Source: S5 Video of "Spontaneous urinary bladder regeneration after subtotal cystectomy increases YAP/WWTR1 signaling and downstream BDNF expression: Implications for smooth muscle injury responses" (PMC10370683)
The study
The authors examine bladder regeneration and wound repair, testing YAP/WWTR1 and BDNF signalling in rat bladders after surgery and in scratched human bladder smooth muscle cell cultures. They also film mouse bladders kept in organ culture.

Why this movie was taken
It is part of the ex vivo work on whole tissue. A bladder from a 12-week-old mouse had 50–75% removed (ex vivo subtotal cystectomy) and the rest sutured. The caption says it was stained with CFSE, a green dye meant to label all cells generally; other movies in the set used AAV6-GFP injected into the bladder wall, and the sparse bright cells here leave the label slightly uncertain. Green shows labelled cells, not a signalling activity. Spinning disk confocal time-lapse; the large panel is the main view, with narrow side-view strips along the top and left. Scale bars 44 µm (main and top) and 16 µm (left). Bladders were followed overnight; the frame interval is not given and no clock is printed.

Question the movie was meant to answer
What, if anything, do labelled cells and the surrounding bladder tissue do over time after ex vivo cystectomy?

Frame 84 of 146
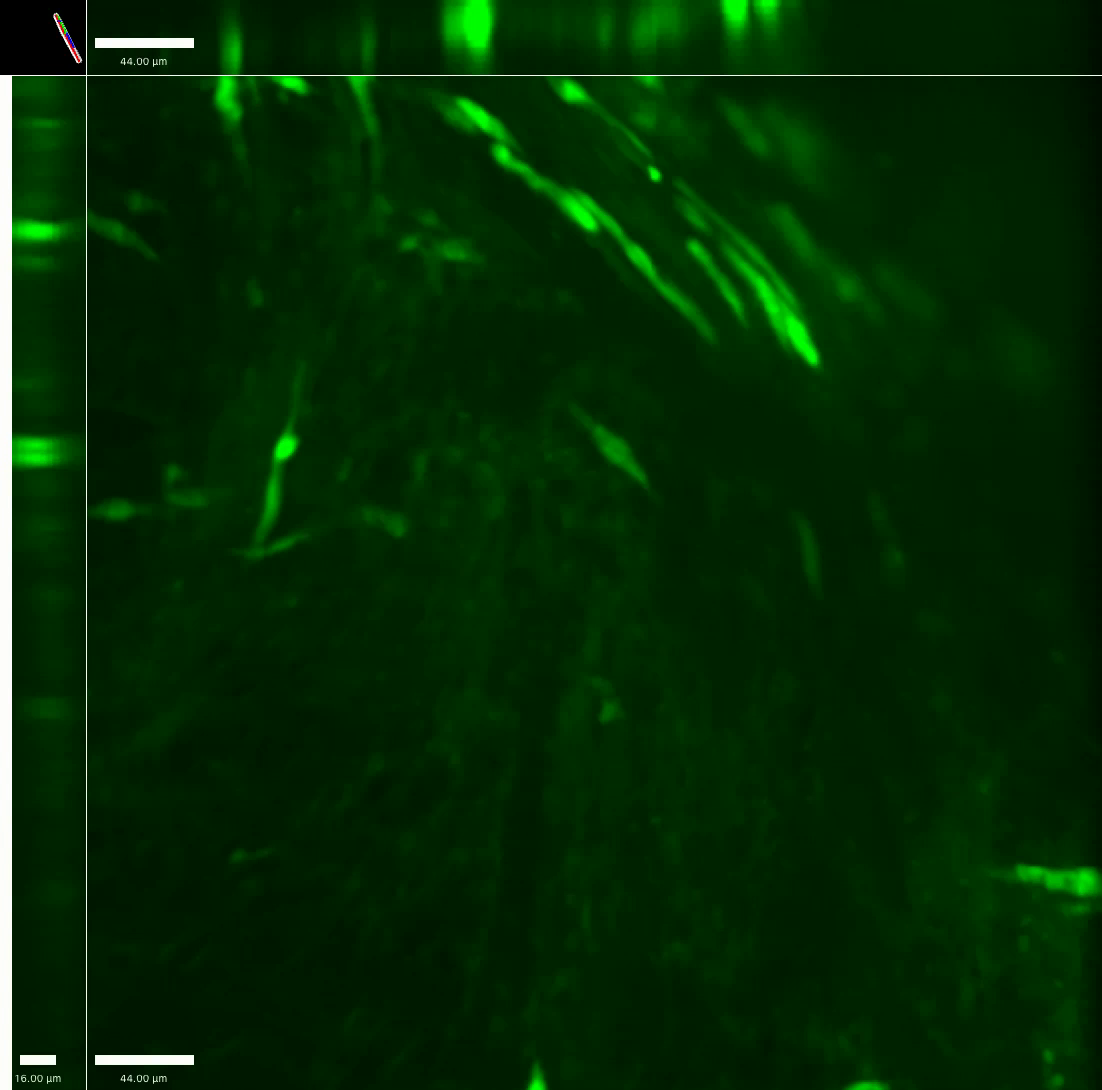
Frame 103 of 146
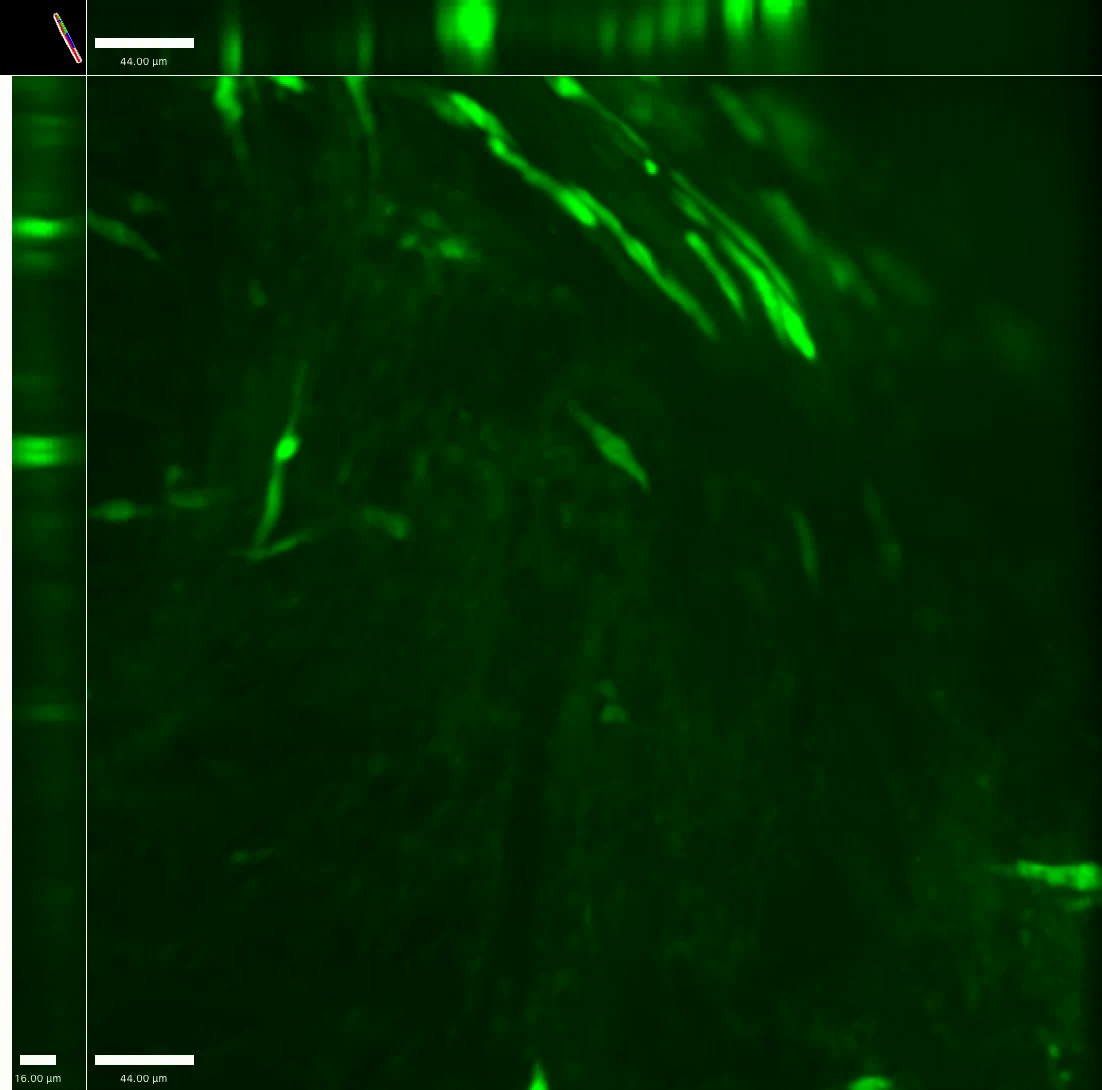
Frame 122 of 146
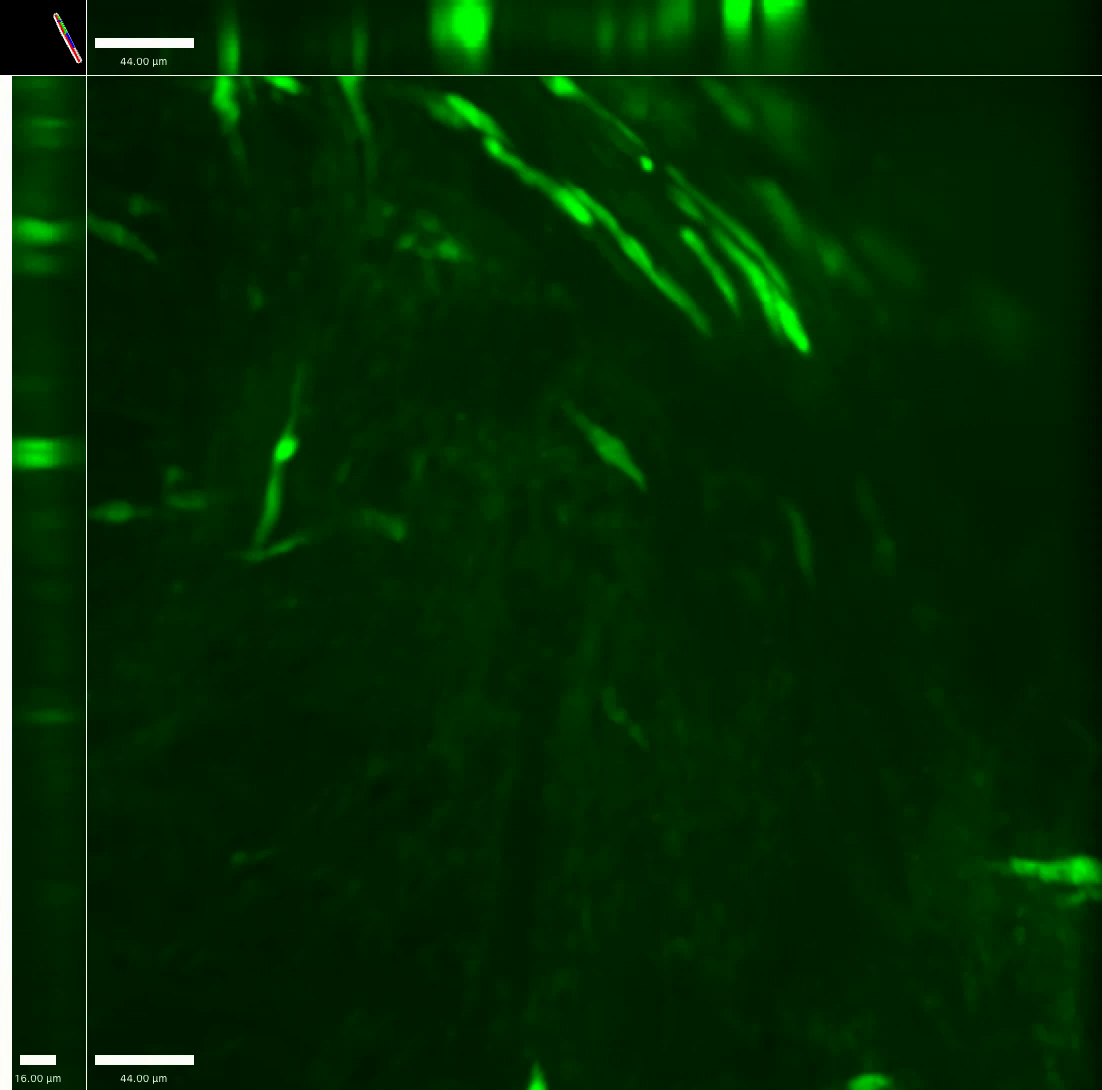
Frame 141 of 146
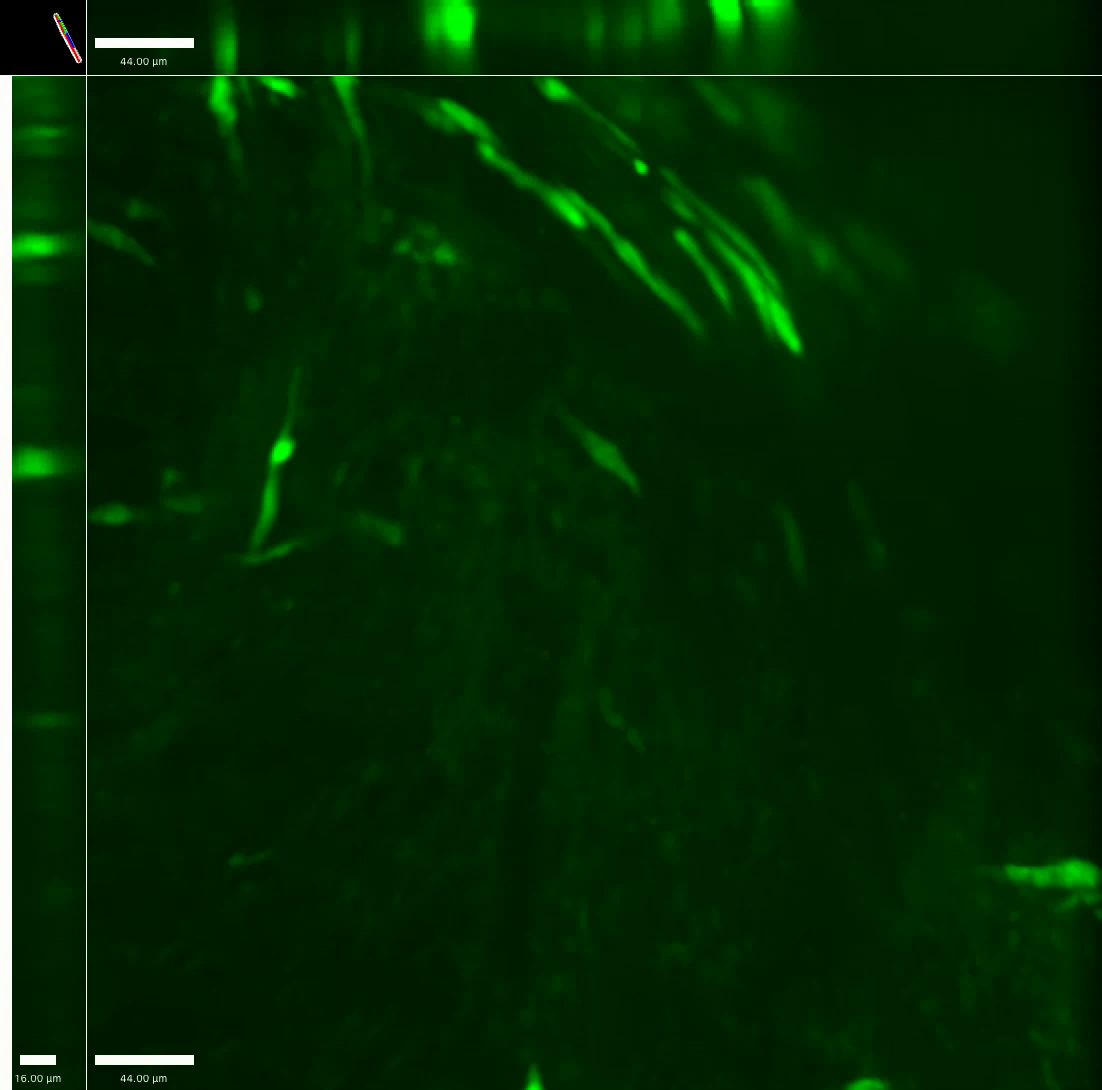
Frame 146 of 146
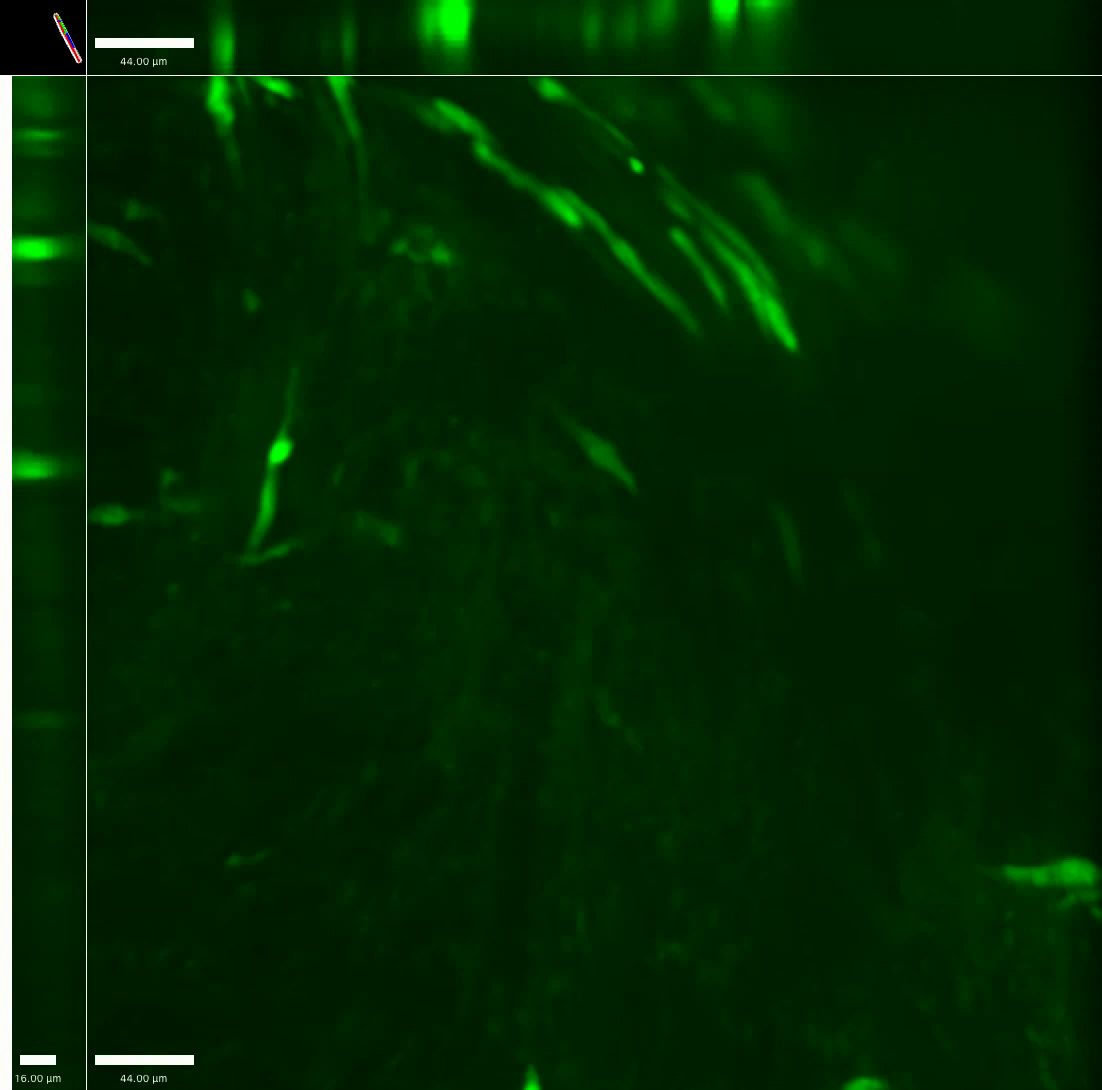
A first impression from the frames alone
Late onset of brief, region-restricted twitches. Seen (notes): jitter begins near frame 108. At frame 113 the strands jump about 1.5-3 µm and return in the next frame, while the rounded-body cell hardly moves. Established: isolated bladders show spontaneous phasic wall micromotions. Inference: muscle in part of the remnant may regain or unmask spontaneous contraction hours into culture. Frictional slip at a suture or dish contact could look similar. Motion in the final two frames is widespread, so vibration is not excluded there.

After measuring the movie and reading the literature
Cut bladder tissue grows jittery late in culture
In one film of a cut mouse bladder in culture, the tissue on one side begins to jump back and forth by about half to two thousandths of a millimetre per frame late in the film, but most of the field moves together in one graded pattern, so the film cannot show whether muscle contracts or a loose piece of tissue is being shaken.

A mouse bladder with its dome removed was filmed in culture. Does muscle in part of the remnant begin to twitch late in the film? The deciding tests, a calcium signal, a contraction blocker and fixed tissue, are absent, so the cause stays open.

The late jitter is real in this one movie. It rises in 82 of 85 tracked tiles and more than doubles in 30 of 33 on the right but 1 of 23 on the left; right-side jitter exceeds its whole earlier range in 31 of 38 frames after 107. The outer strands jump 2.07 um into frame 113 while the rounded cell moves about 0.1 um, and cropped frames show them displaced, dimmed and then largely restored.

Three features change the picture. The onset is a rise, not a switch: the same pattern is recognisable from about frame 41 at about 0.2 um and grows to about 1.1 um around frames 106-113. No separate region twitches: one pattern holds 71% of late fast motion, and 75 of 85 tiles follow one waveform. And that pattern nearly equals the slow deformation of frames 21-106 (cosine 0.91). The tissue behaves as a sheet held at the left and free at the right, which any fluctuating force would move this way.

What supplies the force is untested. Phasic contraction is a natural candidate: isolated bladders show regional micromotions, most mouse bladder strips contract spontaneously, and the anchored side, a rough gauge of stage shake, barely changes. Yet rotation exceeds areal change in 28 of 34 large frames, the field shrinks significantly in only 9 and expands in 8, and frame 113 itself expands slightly. Two strand lengths do shorten at frame 113, but the outer strands dim at the same moment, so tilt or defocus may be responsible. A loosened flap shaken by fluid or stage moves would look much the same. The frame interval is unstated, so a one-frame event has no known duration.

None of three other movies shows the rise, but they are weak tests: the same-dye film has 21 frames, S2 has 16 distinct frames, S3 is noisy. The authors already say some areas 'appear to contract'; no figure viewed shows this experiment.

I conclude that a late, graded increase in shared tissue jitter is real here; locally restarted twitching is not established. Imaging once per second with a calcium reporter, with and without nifedipine, and in fixed tissue, would decide.

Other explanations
1. Passive flap: a suture or dish contact loosens and fluid or stage moves shake the freed side. About 40%. For: single graded mode equal to the slow compliance mode, 75 of 85 tiles share the waveform, left tiles co-move (r 0.83 dy, 0.85 dx), coupled axial motion, rise once the slow pull has levelled off (outer dy about -0.45 um/frame at 41-60, near 0 after 100). Against: stage motion read from the left rises only slightly. Not excluded by any test here.
2. Local muscle resuming contraction only in the outer strands (first reader's reading). About 6%. For: strand shortening at frame 113; areal contraction in 9 of 34 large frames. Against: shared waveform, pattern present from about frame 41, expansion at frame 113.
3. Pure stage, registration or focus artefact. About 4%. The left-right gradient excludes rigid shake as the whole cause; around frame 7 a true rigid shift moves left and right equally (0.11 and 0.09 um). Focus change contributes, but strands visibly translate.
4. Frictional slip may explain single jumps; repeated return argues against it as sole cause.

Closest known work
Nearest: PMC6335571 (passages opened): isolated juvenile rat bladder filmed at 10 frames/s with surface particles; local contractions, elongations and quiescent areas. Same: regional wall motion in an isolated bladder. Differs: whole filled bladder, adequate sampling, drugs, no cystectomy or overnight culture. Left as new: only the late rise of jitter in one cut bladder, cause unknown.
PMC4288323 (passages opened): over 80% of mouse bladder strips contract spontaneously, amplitude varying with time of day; tension in separate strips, not one tissue followed overnight.
PMC7021722 (passages opened): confocal calcium imaging of mouse detrusor slices with spontaneously active cells and visible tissue contraction on carbachol; acute slices.
PMC7576353 (abstract only): sample drift as an obstacle in Drosophila explant imaging; supports the passive rival.

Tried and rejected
A check tracking diverged from a sign error; discarded. Median-filter detrending hides jitter on a steep drift and made the onset look later and cleaner; replaced by linear detrending. A rhythm near 2.4 frames gave p 0.066 over 107-146 and 0.016-0.134 in sub-windows, and frames 60-100 peaked at 5.5 frames (p 0.024); not robust over several windows, not claimed. Side-strip centroid jitter rises on the outer side (0.39 to 1.01 px) but follows dy weakly (r 0.30-0.56), so no axial distance is quoted. S2 is unusable as a time course because of duplicates.

